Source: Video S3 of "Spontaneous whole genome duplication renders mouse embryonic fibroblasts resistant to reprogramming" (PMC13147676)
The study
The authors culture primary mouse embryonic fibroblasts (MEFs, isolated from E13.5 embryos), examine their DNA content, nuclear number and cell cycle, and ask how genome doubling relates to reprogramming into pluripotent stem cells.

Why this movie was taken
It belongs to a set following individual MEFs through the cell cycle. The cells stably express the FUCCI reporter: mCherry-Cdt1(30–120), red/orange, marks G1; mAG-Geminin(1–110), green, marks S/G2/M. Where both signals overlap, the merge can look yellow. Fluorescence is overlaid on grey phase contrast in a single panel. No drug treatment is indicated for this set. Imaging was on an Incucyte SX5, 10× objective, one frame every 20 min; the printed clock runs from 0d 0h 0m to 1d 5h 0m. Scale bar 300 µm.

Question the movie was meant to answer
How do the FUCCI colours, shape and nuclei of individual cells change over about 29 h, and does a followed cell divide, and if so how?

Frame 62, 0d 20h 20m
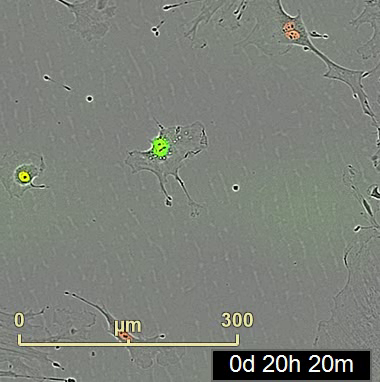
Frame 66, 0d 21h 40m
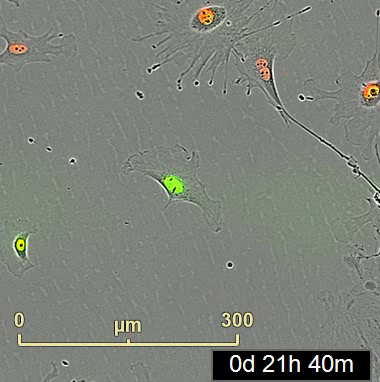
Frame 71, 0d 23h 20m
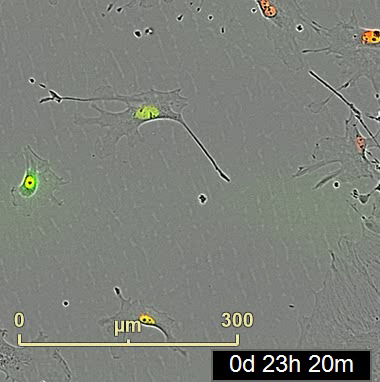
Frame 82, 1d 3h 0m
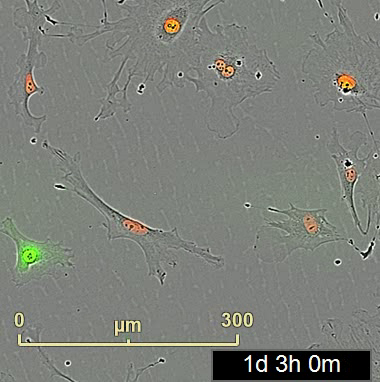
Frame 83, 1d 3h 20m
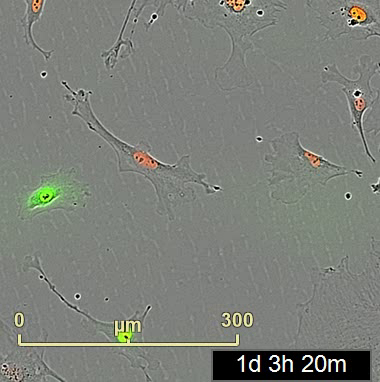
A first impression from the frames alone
A flat, mononuclear fibroblast goes from Geminin-positive back to Cdt1-only without any visible mitosis. Seen: the cell is Geminin-only from about 11 h 40 min, regains Cdt1 from about 20 h, loses Geminin between 23 h and 24 h, and stays Cdt1-positive with one nucleus to 29 h. Frames around the switch show it spread with long processes, nucleolus-like bodies and no rounding, furrow or second nucleus. Established: APC/C-Cdh1 can destroy Geminin in G2 without mitosis. Inference: it skipped mitosis, and if replication was complete it is now a mononucleate cell with doubled DNA. This happened without any indicated drug. Light stress from repeated imaging or reporter expression is an open alternative cause.

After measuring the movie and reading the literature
Fibroblast leaves G2 without dividing, already published
One cultured mouse fibroblast switches its cell-cycle colours from "after DNA copying began" back to "before DNA copying" while keeping one intact nucleus, and the source paper already shows this very cell as its example of genome doubling by endoreplication.

What cannot be tested comes first: this movie gives no DNA content, chromatin marker, second S phase or low-light control. The claim is therefore limited to one cell leaving S/G2 with its nucleus intact.

That part is real. The central fibroblast is red at the start, reaches Geminin-only by about 12 h, and stays strongly green until 23 h. Its red reporter rises from about 19h40 (nucleus minus ring: 0 at frame 60, 44 at frame 70) while green is unchanged. Green then falls over four frames, 117, 69, 45, 6, and red keeps climbing to 91. In every frame the nucleus is single, with nucleolus-like bodies and colour confined to its outline; nothing rounds or splits.

I compared it with 13 other green-loss events in the five FUCCI movies. All 13 show a rounded or condensed stage; this cell alone does not, 1 of 14. Red did not rise before mitosis in the two comparison cells measured.

Two observations count against easy versions of the argument. In Additional file 12 a cell divides while keeping long processes, with mitosis visible in one frame only, so retained processes prove nothing. In Additional file 3 the cytokinesis-failure cell loses half its nuclear green just before rounding, so a gradual fall alone proves little. What remains is the combination: intact nucleus, graded colour inside it, red already returning, one nucleus afterwards. A missed mitosis is about 5%.

Mitotic bypass is the best reading. The 4N nucleus is likely but inferred, APC/C-Cdh1 is inferred, and the cause is unknown. "Endoreplication" is stronger than this movie shows, since no second S phase is followed.

It is not new. Fig. 1E, bottom row, labelled EnR, shows this very cell at matching times, and Fig. 1F puts EnR below 10% of genome-doubling events among 150 cells. Fig. 3A and Fig. S3, the other FUCCI figures, show rounded mitoses. None of the 11 events examined in the four other FUCCI movies repeats it, as expected for a rare route.

Outside the paper, Geminin loss without mitosis is established after cyclin E induction, with better proof (PMC7619399), after DNA damage or Nutlin-3A (PMC12316910), and after loss of mitogen signalling (PMC10338338). Left over is the order, red about 3 h before an approximately one-hour green collapse without drug, in one cell on a display-scaled overlay. Low interest.

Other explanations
(1) Brief mitosis or slippage missed between frames: about 5%. A mitosis can occupy one frame (file 12, frame 39), so sampling alone does not exclude it; but that cell had two red nuclei next, while here the nucleus is intact and intermediate in colour in consecutive frames, with red already rising. (2) Identity swap: about 1%; isolated cell, continuous shape. (3) Bleaching, focus or overlay artefact: about 3%; neighbours stay green in the same frames. (4) Exit before replication finished, nucleus below 4N: about 10%; untested. (5) Light or transduction stress as cause: cannot tell; Methods state no phototoxicity at default exposure, no control found. This concerns cause, not occurrence.

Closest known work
Nearest: PMC13147676 (source, opened): same cell, same reading. Nearest outside it: PMC7619399 (opened, passages): cyclin E-expressing U2OS; about a third lose Geminin without mitosis, G2 to G1 "mitotic bypass", with H2B proof and usually a following S phase; induced and human. PMC12316910 (opened, passages): RPE1 FUCCI, DNA damage or Nutlin-3A; Geminin lost and Cdt1 gained without mitosis, tetraploid G1 arrest; Geminin loss >4 h versus within 30 min in normal mitosis, here about 1 h without drug. PMC10338338 (opened, passages): up to 15% of post-R MCF-10A cells exit S/G2 with APC/C reactivated after loss of mitogen signalling. PMC3277280 (abstract only): drug-induced endoreplication with FUCCI. Left as new: only the order and speed of the colour change in one undrugged cell.

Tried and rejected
Dropped my own argument that retained processes exclude mitosis (counterexample in file 12). Weakened the argument from slow Geminin loss (the CF cell also loses nuclear green before rounding). Nuclear area as a ploidy proxy rejected: half-max about 120-150 px at the start, 207-234 px at frames 84-89, but it depends on colour, threshold and spreading. Red minus blue inflated by bright green; replaced by raw red minus ring. MS-cell values at frames 86-95 are distorted by the dark rounded phase image and were not used for the red test. Track entries at (238,318) and (18,318) are scale-bar lettering.

